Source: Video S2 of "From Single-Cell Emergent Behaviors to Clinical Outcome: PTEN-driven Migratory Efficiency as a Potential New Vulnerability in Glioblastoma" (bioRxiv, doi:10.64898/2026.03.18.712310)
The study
The authors grow primary cultures from glioblastoma (brain tumour) surgical specimens of 30 patients, film single cells moving on a dish, extract each cell's path and shape, and ask whether the way cells move relates to tumour genetics and patient outcome. Normal human astrocytes are the comparison.

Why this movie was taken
It illustrates the segmentation and tracking step. It is phase-contrast time-lapse (10x air objective, 37 °C, 5% CO₂) of sparsely seeded, untreated primary glioblastoma cells on a glass-bottom dish, one frame every 5 min for about 18 h (219 frames). No clock or scale bar is visible in the frames supplied. There is no fluorescent marker: the coloured fills and outlines are software masks (Cellpose in TrackMate), and the coloured lines are the tracked paths (LAP tracker). Each colour identifies one tracked cell, not a cell type. Single panel. The paper does not explain the grid of dark circles, nor say which patient's culture this is.

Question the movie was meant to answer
How do individual cells move and change shape over the recording, and how do their paths differ from one another?

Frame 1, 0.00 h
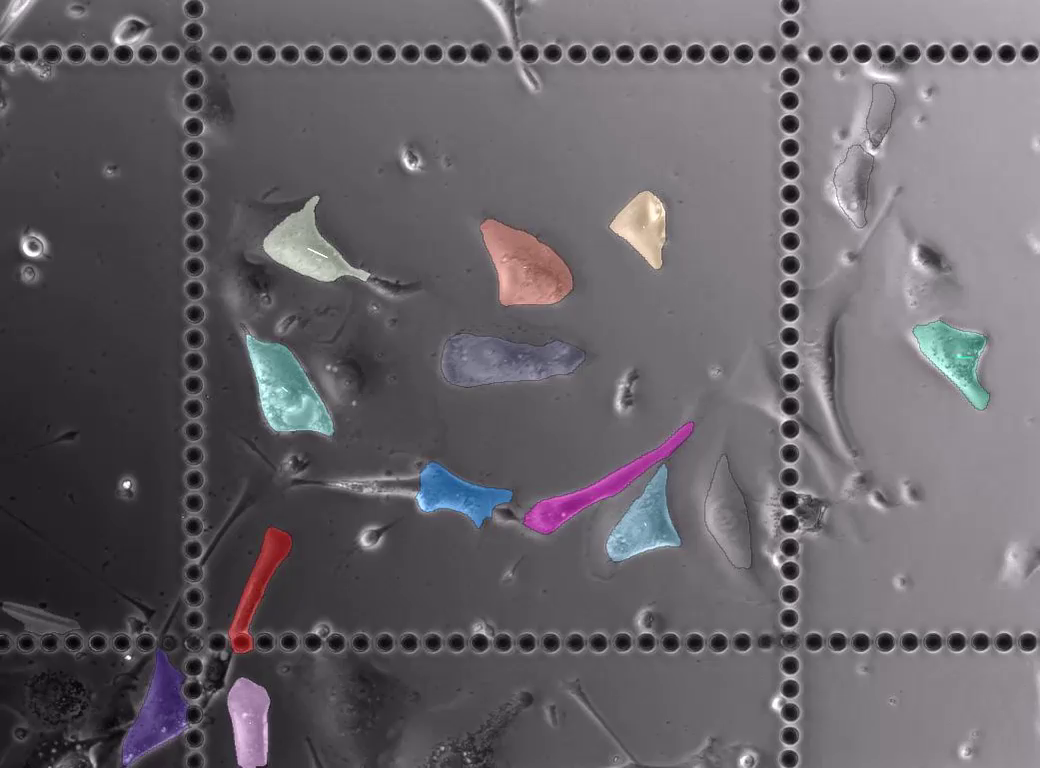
These are primary glioblastoma cells, taken from one patient's tumour and seeded sparsely, so most have open substrate around them and each can move largely on its own. Adherent cells like these generally crawl by polymerising actin at a leading lamellipodium, anchoring it through integrin adhesions, and using actomyosin contraction to pull the body forward and release the rear. Shape therefore gives a rough readout of the balance between protrusion, adhesion and contraction. The recording asks how that balance shifts in each cell and whether it yields persistent, wandering or nearly stationary paths.

At the start the cells are attached and already varied in shape. Some are spread into broad or triangular sheets with pointed corners, probably where adhesions hold the edge under tension; others are drawn into narrow spindles, suggesting a more bipolar organisation. Several lie close enough to touch, so contact could redirect them. Two outlined bodies appear to continue into thin processes that the masks leave out, although the longer one might belong to a neighbour; measured shapes may thus understate elongation. Small, bright, rounded objects may be poorly attached or dying cells, or debris. Tracks are absent or only short stubs, and a single frame cannot establish which end leads.

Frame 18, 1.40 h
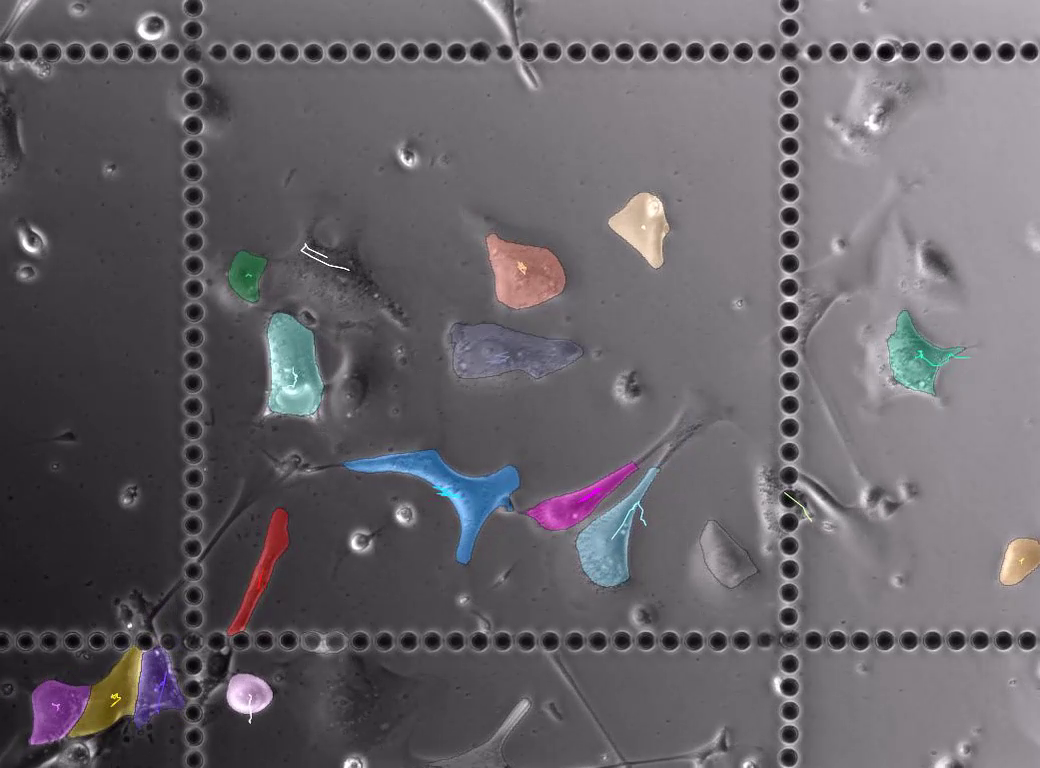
The cells are already separating into different behaviours. The triangular cell beside the long diagonal spindle has become a teardrop, its broad end advancing away from a thinning tail, as expected if actin protrusion leads and the rear adhesions release slowly. The polygonal cell at the far right shifts toward the central group, its trailing edge drawn into points. The pale, kite-shaped cell above hardly moves, so its protrusion and adhesion are probably balanced.

The branched central cell extends a new side process while its body stays near its starting place. Its long process now falls within the mask, so its first track step mostly reflects segmentation, not migration. The two cells whose masks vanish are still attached too; one regains its outline.

Near the lower edge, an elongated cell shortens and rounds up between about 0.7 and 1.2 h. This could be mitotic entry or adhesion loss; no division is visible yet.

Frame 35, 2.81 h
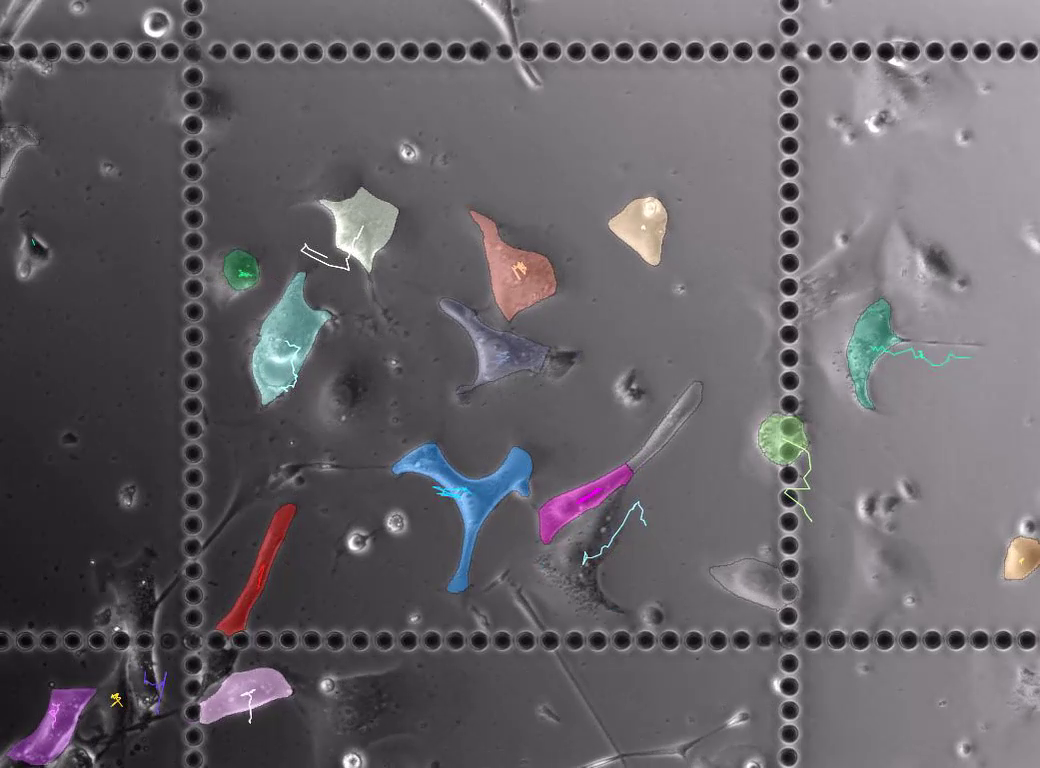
The rounded cell near the lower edge spreads again into one broad, flattened body between about 1.65 and 1.9 h. No second daughter is visible, so temporary loss of adhesion now looks likelier than mitosis.

The most persistent migrant is the far-right cell. Its front widens into a crescent while a thin fibre still anchors the rear, which suggests broad actin protrusion outpacing release of the last rear adhesions. The teardrop cell instead splits its effort: its front broadens, then pulls out at two ends as the tail shortens. It is still attached after its mask disappears.

The granular upper-left cell leaves its neighbours and draws in its tail, though its track jumps partly because the mask returns late. The cell below then extends into the vacated space, probably as contact eases.

The branched central cell lengthens its downward process while the opposite, longer arm retracts. With competing protrusions, it remodels without net travel, as does the neighbour above, which becomes three-armed.

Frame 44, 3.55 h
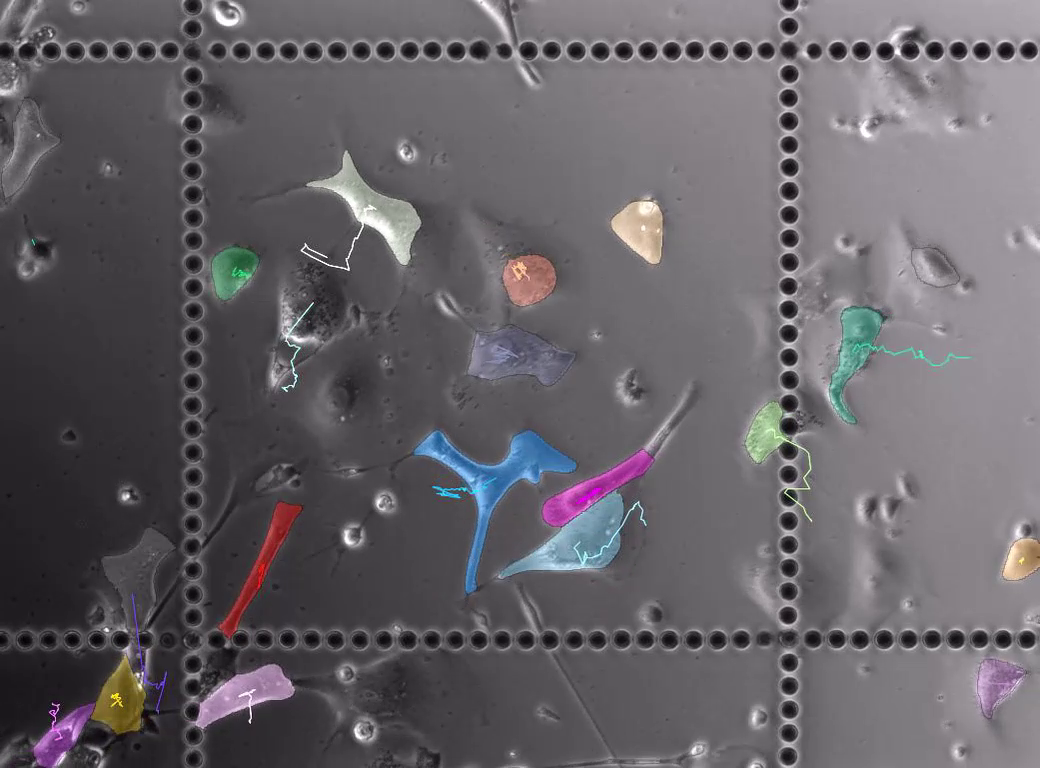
Several cells are shifting material between old and new extensions. The three-armed cell drains its lower arm around 3.1 h, but a granular patch stays at the old tip with fine granules still leading to it. A thin attached sheet therefore probably remains outside the mask, and the arm is not simply abandoned. The opposite end keeps protruding, and the third arm persists as a bulb on a thin stalk.

Its neighbour above only appears to round up. Its broad triangular sheet, granules and nucleus hardly change while the mask shrinks onto the thicker body, so this is neither tail withdrawal nor detachment.

The far-right migrant slows almost to a stop. Its trailing fibre lets go by about 3.6 h and its mask becomes club-shaped, yet a thin sheet still faces the centre, so the front has stalled before it has disappeared. The former teardrop withdraws its lower extension and regathers beside the spindle, with a new tail on the opposite side.

The branched cell finally shifts slightly as its right arm flares toward the spindle, so its competing protrusions are becoming less evenly matched.

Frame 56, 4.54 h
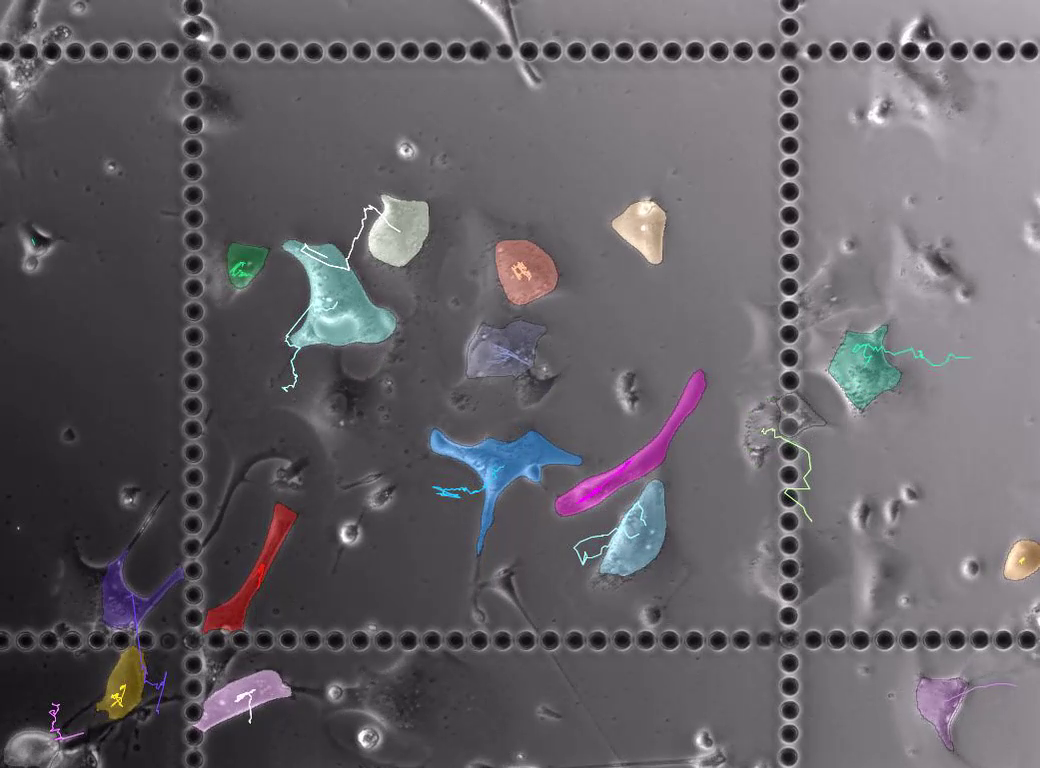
Rear release is now letting several cells reset their polarity, but only some turn that into travel. The far-right migrant pulls in its tail by about 3.9 h, then spreads in several directions into a star. Its track stalls, probably because protrusions around the edge compete without one dominant front.

The former teardrop retracts its lower-left tail, then slides back up alongside the spindle, so its path nearly closes a loop. The triangular cell at the lower right does the opposite: it moves steadily toward the centre with a broad front and drawn-out rear corners, as in persistent crawling.

The three-armed cell reabsorbs its stalked bulb by about 4.05 h while ruffled lobes spread at the opposite end; its mask splits around them. The branched cell's body edges toward the spindle, supporting the earlier imbalance, but its downward process stays anchored at its far tip and only thins, so the apparent shortening is a loss of mask.

In the lower-left corner, a spread cell becomes bright and rounded; mitotic entry or weakened adhesion could explain this, and no division is visible.

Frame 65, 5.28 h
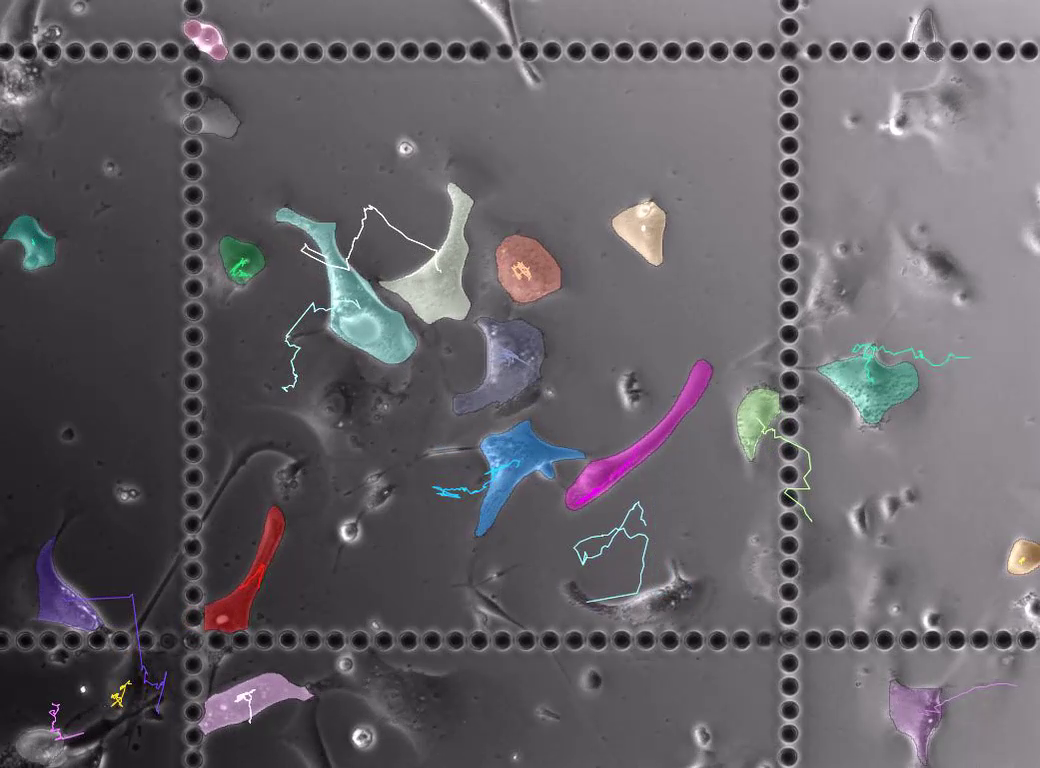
Several cells now convert competing protrusions into one axis. The former teardrop breaks out of its loop: it stretches a tail toward the spindle, becomes a crescent and moves away, releasing that tail by the end. A broad actin-driven front probably outpaced rear release. Its mask then drops out with the cell still attached, so the sharp final sideways track step is segmentation.

The granular cell loses its rounded outline within about half an hour, pushing broad points toward the central group while a long tail holds behind. The neighbour beside it likewise advances with a widening front and thinning tail.

The branched cell finally resolves its stalemate: its left arm thins to a fibre as the body shifts toward the spindle, though the mask's loss of that arm exaggerates the step. The three-armed cell swings its ruffled lobe round without much travel.

At lower left, a branched cell moves quickly outward. A long process stays behind, so its apparent right arm may have belonged to a neighbour.

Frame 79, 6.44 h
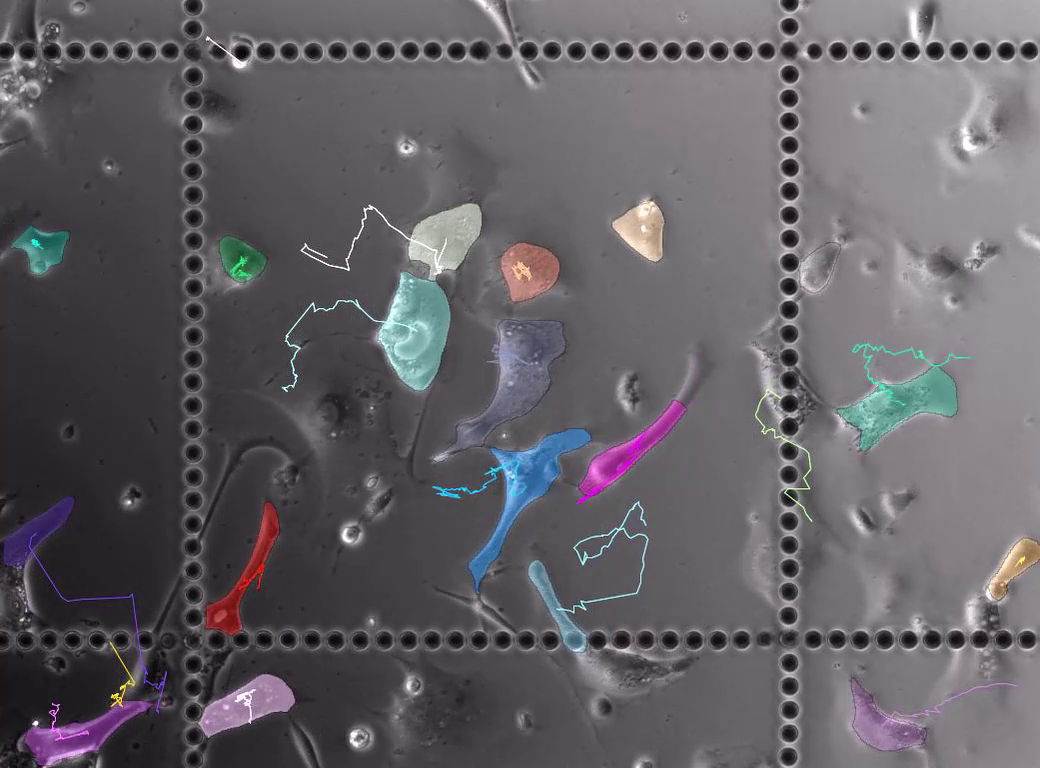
Contact and rear release now reshape the central group. The granular cell is touching its neighbour's flank as the interval opens. Its upper tail drains into the body by about 5.7 h, although a thin sheet remains outside the mask. Late in the interval it withdraws its side point and regathers on the far side, perhaps through contact inhibition of locomotion, though a narrow connection may remain. The neighbour stretches its long tail further before releasing it by about 6.2 h and compacting, while a thin process outside its mask lengthens downward.

The branched cell again pulls two ways: its downward process, anchored throughout, fills out, while its right arm leaves the spindle after 6 h and swells into a blunt lobe. The three-armed cell stretches its lower arm toward it.

The far-right star regains a single axis, with a broad front and narrowed rear, and turns back on its earlier course. The lower-right migrant continues inward as a crescent. The rounded cell in the lower-left corner flattens into one elongated body by about 5.9 h with no second daughter visible, which favours weakened adhesion, though the frame edge cuts it off.

The former teardrop keeps crawling away, but its mask covers only a rear process, so its track under-reports body movement.

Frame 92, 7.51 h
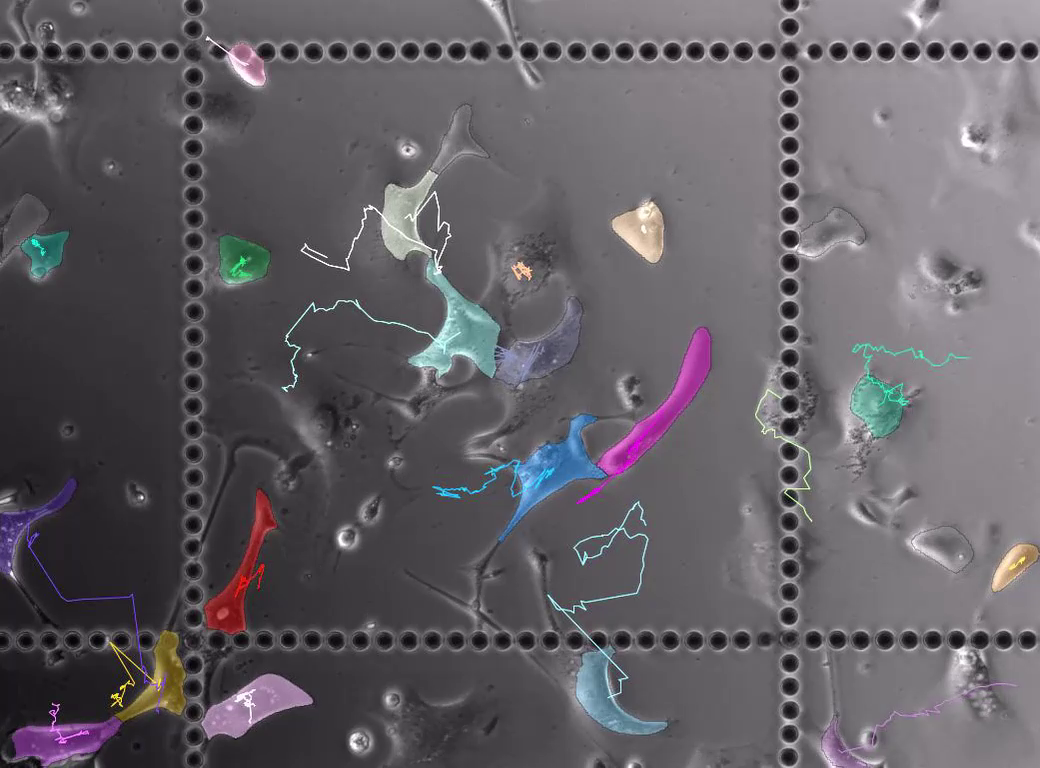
The central contact now resolves into movement apart. The granular cell sends a point away from its neighbour by about 6.9 h, and this opens into a fan while the body narrows behind it. A thin tether still links the pair, so the narrow connection suspected earlier was real. This fits contact repulsion with slow adhesion release; the split mask leaves out the fan, so the track folds back wrongly. The neighbour stretches its end of the tether, ruffles, and moves sideways until it touches the three-armed cell, which raises a horn-like arm around the rounder cell above.

The branched cell thins its blunt lobe and shifts onto the spindle's near end as its downward process narrows.

The far-right cell withdraws its broad front and compacts by about 7.35 h, leaving a ragged process, so its regained polarity was brief. The lower-right migrant keeps going, trailing a long fibre. The former teardrop turns its crescent front downward; its large track step is mask recovery.

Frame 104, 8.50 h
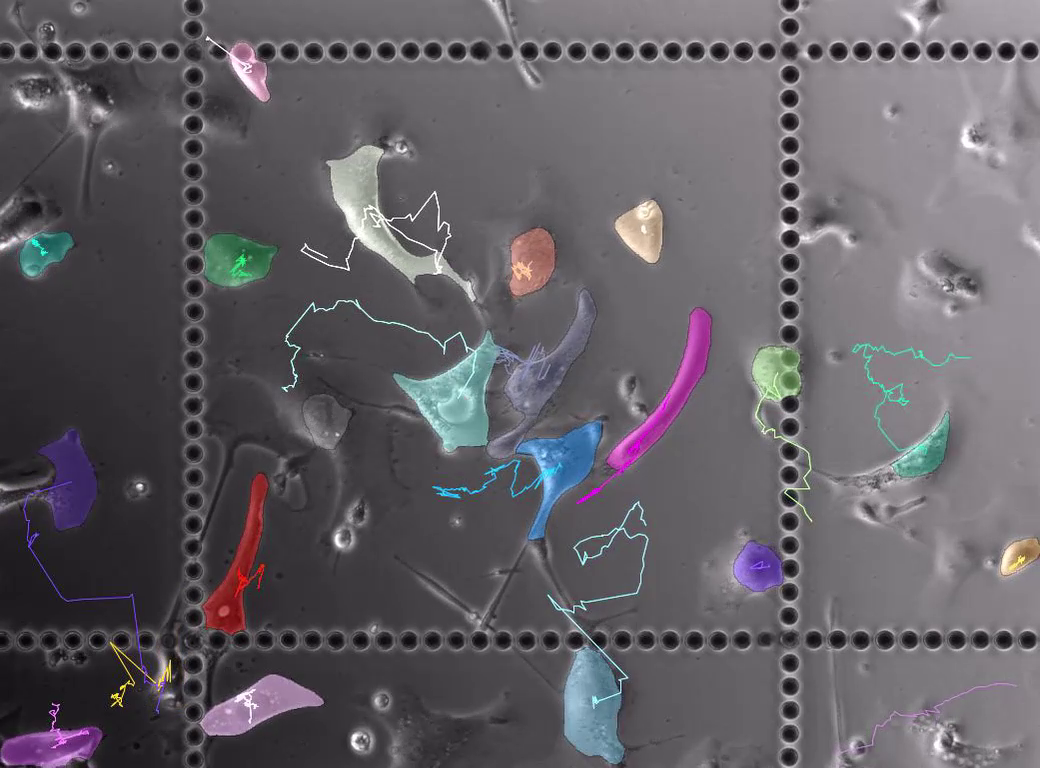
Old fronts are being dismantled and replaced, which changes direction more than it adds distance. The granular cell abandons its fan, which thins to a strand and pulls in by about 8.2 h, leaving residue. Its body then stretches into a new blunt front away from the group. A tail still points down the fibre to its neighbour, so contact repulsion has not fully separated them. The neighbour ruffles and spreads on the opposite side; its last jump in area partly reflects the mask recovering a ragged lobe.

The three-armed cell keeps an arm resting beside the branched cell; its sudden appearance in the mask near 8 h is recovery of an extension already drawn out. The branched cell's upper lobe separates from the spindle by the end, probably as adhesions there release, while the former teardrop's trailing process comes to lie against the branched cell's downward process.

The far-right cell repolarises after compacting: by about 8.2 h it is a crescent trailing a long process, consistent with renewed front-led crawling. The former teardrop loses its crescent and slows.

At far left, a cell turns inward behind a broad front, while at lower left the cell beside it detaches from its neighbour and shrinks to a bright body, perhaps by contraction.

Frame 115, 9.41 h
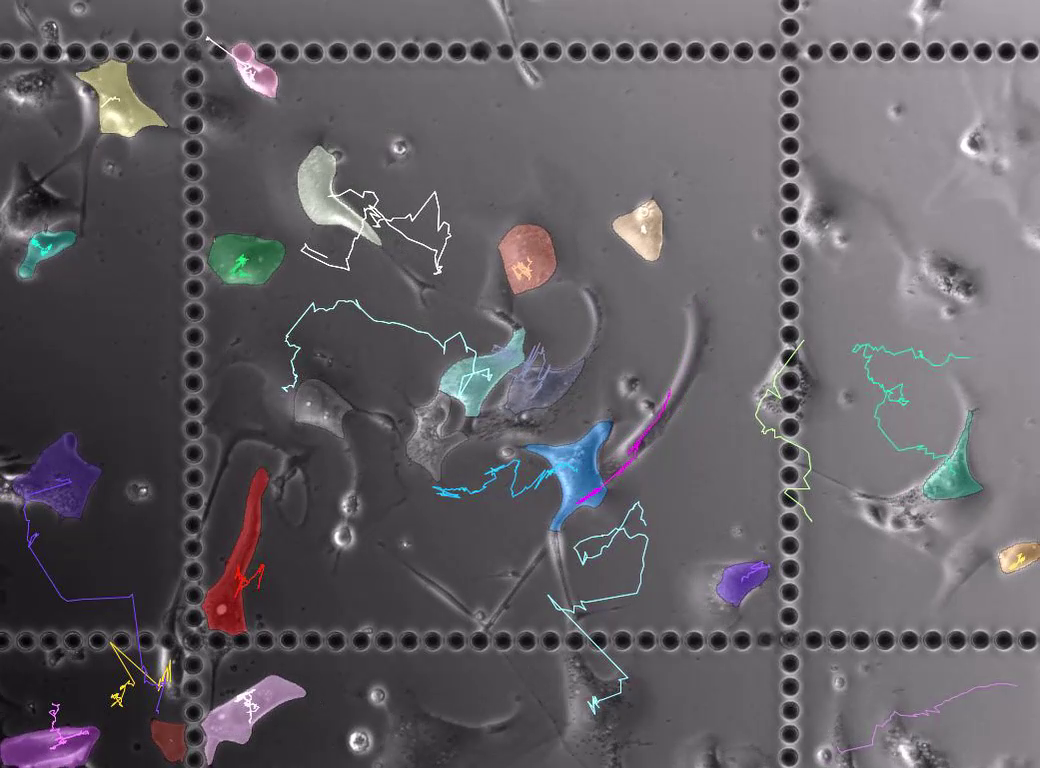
The granular cell loses its broad contact with its neighbour but also gives up the front that was carrying it away. Its tail pulls clear by about 8.67 h, probably under tension, yet a very thin thread still runs from its forked end toward the central group, so separation is incomplete. The blunt front fans out until about 8.9 h, then thins to a stalk and is pulled in by 9.4 h, while the body bulges sideways and the tail draws to a spike. Contraction at both ends with fresh spreading at the flank would turn its axis.

The neighbour narrows and reaches up toward the rounder cell. Its sudden loss of area is largely segmentation: the part left out is its own granular cytoplasm around a large bright ring, an inclusion that travels with the cell.

The former teardrop's trailing process now abuts the branched cell's downward process, forming a taut strand as the branched cell spreads into a star and a thin sheet beside the spindle, which stays attached though its mask vanishes. The far-right cell reaches several small refractile bodies and loses its crescent for a triangle, and the far-left cell's broad front becomes several points, so both have weaker polarity.

